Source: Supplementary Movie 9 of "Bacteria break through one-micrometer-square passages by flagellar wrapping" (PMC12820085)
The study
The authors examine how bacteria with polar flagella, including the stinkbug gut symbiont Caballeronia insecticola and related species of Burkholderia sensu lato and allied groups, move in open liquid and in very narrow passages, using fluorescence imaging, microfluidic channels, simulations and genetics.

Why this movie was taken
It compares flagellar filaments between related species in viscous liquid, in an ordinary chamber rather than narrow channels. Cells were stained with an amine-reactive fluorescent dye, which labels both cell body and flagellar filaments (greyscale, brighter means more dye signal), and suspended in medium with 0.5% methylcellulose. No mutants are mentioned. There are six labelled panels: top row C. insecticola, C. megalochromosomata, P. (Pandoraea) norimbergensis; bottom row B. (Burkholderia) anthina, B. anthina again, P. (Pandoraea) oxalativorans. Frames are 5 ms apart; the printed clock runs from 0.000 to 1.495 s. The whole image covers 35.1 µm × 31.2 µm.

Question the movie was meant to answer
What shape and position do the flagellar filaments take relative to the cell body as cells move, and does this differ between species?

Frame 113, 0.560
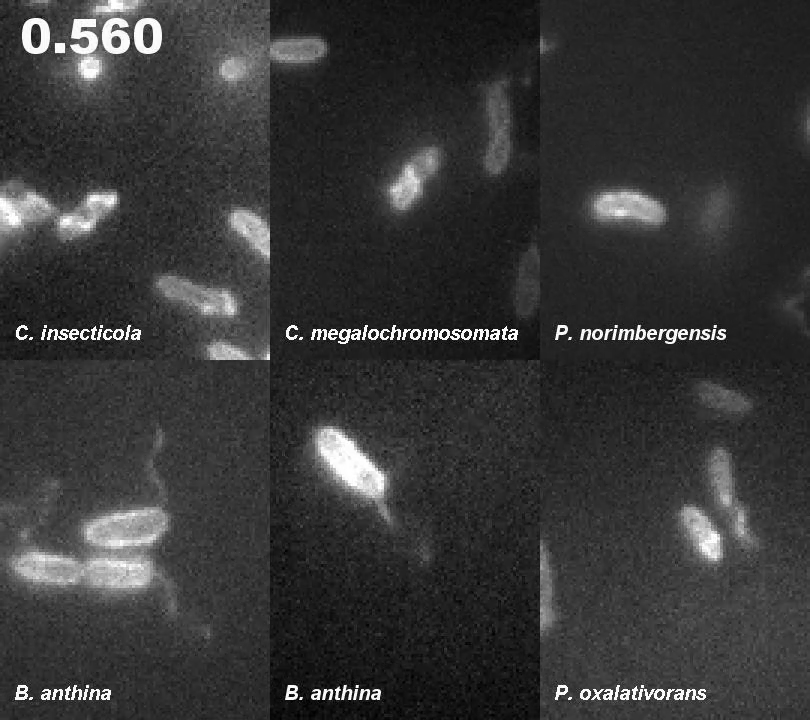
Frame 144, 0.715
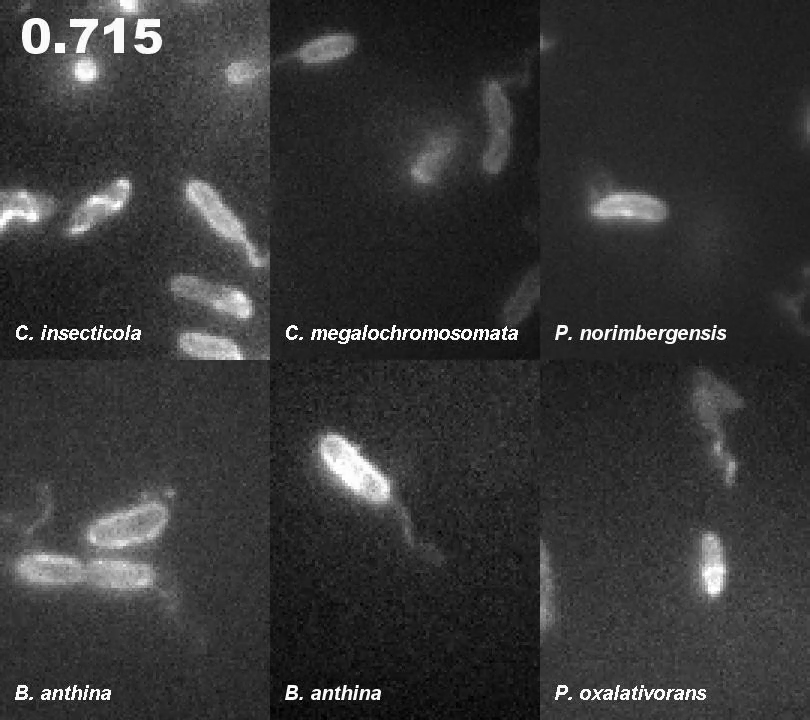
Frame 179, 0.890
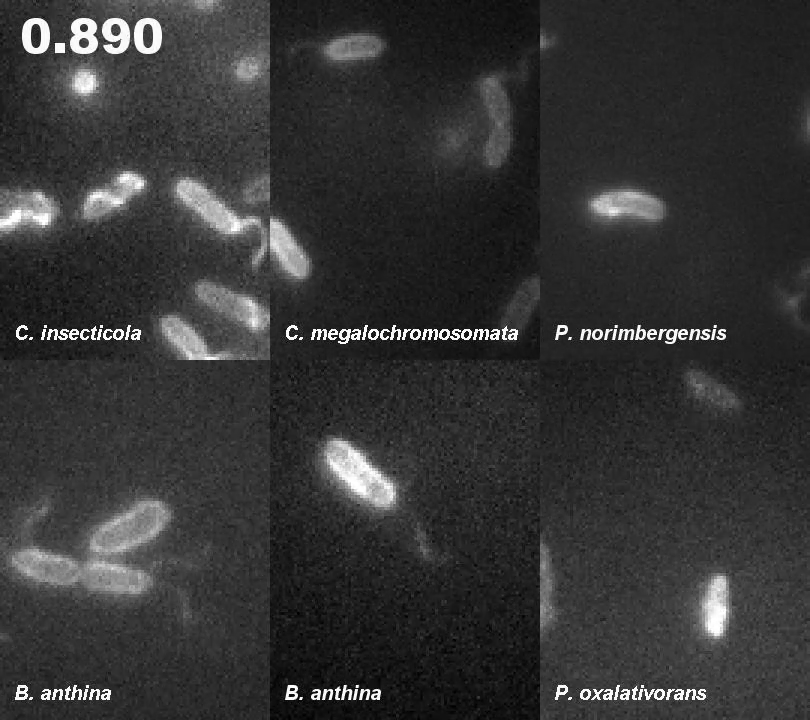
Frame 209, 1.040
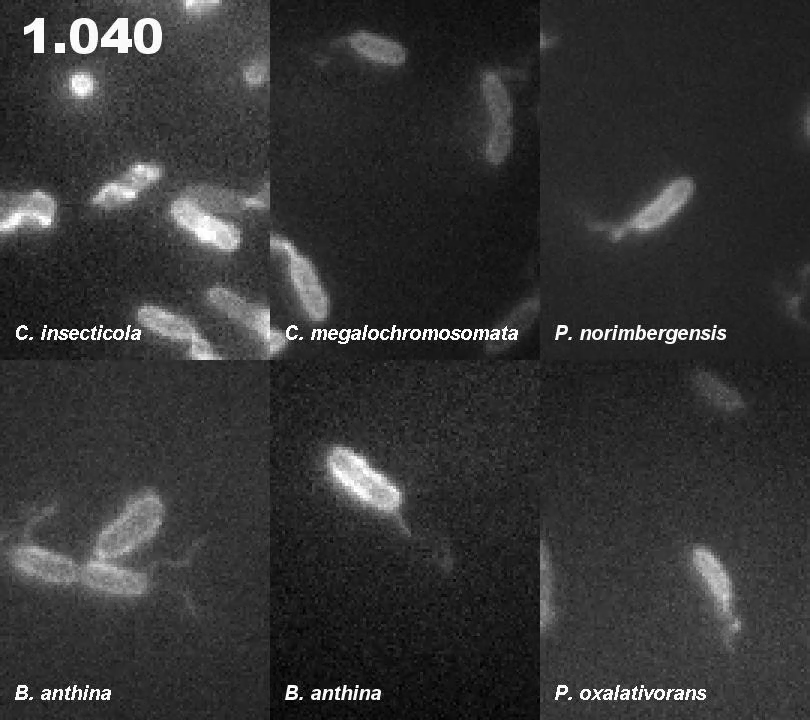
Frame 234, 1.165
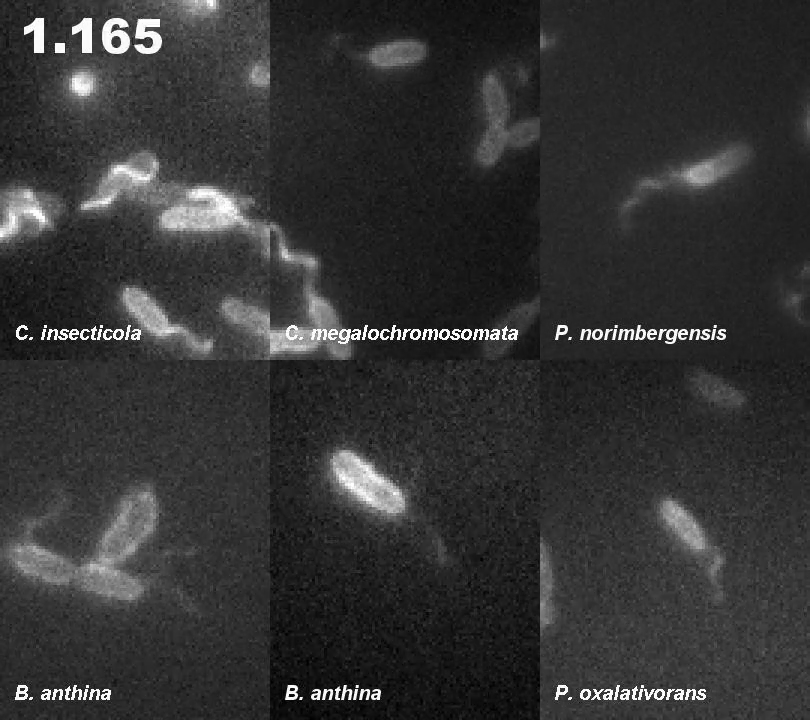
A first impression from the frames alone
B. anthina cell reverses its pivot at about the time its free-pole filament collapses, a possible motor switch or failed wrapping attempt. Seen: until about 0.5-0.6 s this body swings roughly 90 degrees one way, with an extended filament rising from its free pole. From about 0.64 s the filament shrinks to a short irregular signal at that pole. The body then swings back the other way and is nearly at its starting angle by 1.4-1.5 s. My notes treated the filament loss as probable defocus and did not link it to the pivot reversal. Defocus alone would not reverse the swing. Inference: during the first swing the free pole moves away from the filament, as in pushing, and afterwards it moves back. B. anthina may therefore switch rotation and partly retract or fold its filament without stable coils. If so, the species difference would lie in completing the wrap rather than in switching. Elastic recoil at the contact point, or thrust from the neighbours, are alternatives.

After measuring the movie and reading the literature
One bacterium's flagellar waves reverse before folding
In one Burkholderia anthina cell the waves on the flagellum and the swing of the body reversed almost together, and the flagellum began to fold up at the cell pole about 60 to 75 thousandths of a second later; the paper already shows this same cell's fold, but a second cell had similar reversed waves and did not fold.

Two limits come first. This is one cell touching two neighbours, and a second B. anthina cell speaks against any general rule: its waves run mostly inward for 1.5 s with no fold. Motor rotation sense was not measured.

The upper cell is held at one pole and carries a flagellar filament or bundle at its free pole. The pivot reversal is real: its angle falls from 90° to 14°, then returns to 87°, turning at frame 111.4 (interval 110.7-111.9). The filament loss is also real. Its height above the pole falls from 4.1 to 1.4 µm between about frames 118 and 136, leaving paired dots beside a sharp body, which defocus would not give.

The first reader's order is wrong. The body turns 50-60 ms before the filament clearly recedes. Taken literally, that meets the reader's refutation condition. But before any change of length, the travelling waves on the filament reverse: 23 of 24 good steps are outward at frames 83-106, and 11 of 12 inward at frames 113-126, with the turning point near frame 108.5. Wave frequency and body angular velocity are tied (r = -0.92; none of 43 circular shifts as strong), though much of this is the shared sign change (within-part r -0.71 and -0.37). The sign fits a filament that pushes the free pole away and then pulls it back. My earlier report printed the sign as positive; that was an error.

So this cell most likely switched from pushing to pulling, and its filament began to fold 60-75 ms later. The motor switch is inferred. Neighbour thrust remains possible: the lower-right filament also changes at about frames 117-150 and its waves could not be measured. The late swing stalls near 0.75 s, then continues at 68-90°/s, so its cause is not settled. No wrapped stripes were seen on the body.

The source paper already uses this cell. Movie S18 matches S9 frames 121-219, and Fig. 4a presents the event as a switchback with CW rotation. Fig. 3f counts a ring class in B. anthina, and Fig. S9 simulates it with a stiff hook. The clip starts after the turn, so only the wave reversal, pivot reversal and delay are left as new, in one cell. The same order, push to pull and then bending near the pole, is known in P. putida; a model links hook stiffness to whether a cell pulls or wraps.

The finding is mostly the paper's own. The useful next step is to time wave reversal against folding in many free B. anthina cells, and to ask why some inward-wave cells do not fold.

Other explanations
1. Neighbour thrust or torque as main cause of the turn (0.12): the lower-right filament changes at about frames 117-150, after the turn at 111; its wave direction is unmeasured, so this is not excluded.
2. Defocus or bleaching (0.03): against, progressive recession over about 12-15 frames, dots at the pole, sharp body. Bleaching is slow and smooth.
3. Elastic recoil at the contact as sole cause (0.04): does not explain the wave reversal or a sustained swing of about 70°.
4. Collapse causes the reversal (under 0.02): the turn precedes it by 50-60 ms.
5. Full wrap with the tip at the contact pole (0.03): no stripes seen.
6. Aliased wave direction (low): steps are small, median 20°, maximum 63° per frame, but a rate near 180 Hz the other way cannot be formally excluded at 200 frames/s; blur at that rate would be expected.

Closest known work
Nearest: PMC12820085 (source, opened): the same cell and fold. Left as new: the wave and swing reversal before the clip starts, and a delay of about 60-75 ms, in one cell.
PMC5711944 (P. putida, opened in passages): push to pull goes with a rotation switch; pull to wrapped starts with bending near the pole. Same order; the wrap completes there.
PMC6299084 (S. putrefaciens, opened in passages): instability of the proximal filament under CW rotation at high load; wraps fully.
PMC9021275 (model, opened in passages): under CW torque a threshold separating pull from wrapping rises with hook stiffness. This would fit the second B. anthina cell's inward waves without folding, but that link is inference.

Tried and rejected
Reach measures in checks were contaminated; per-frame reach in a check was noisy; the thresholded contiguous reach in a check replaced them. Fits before frame 83 are mostly poor: only 3 good steps, all outward, in a check, with the contrary frames 71-74 in a check. No good steps during the collapse (frames 127-136: 0). The first circular-shift test used the wrong tail and was redone. Neighbour phase failed. Lower-cell body fits are unreliable early because of saturation. C. insecticola wrapping was viewed, not wave-measured.

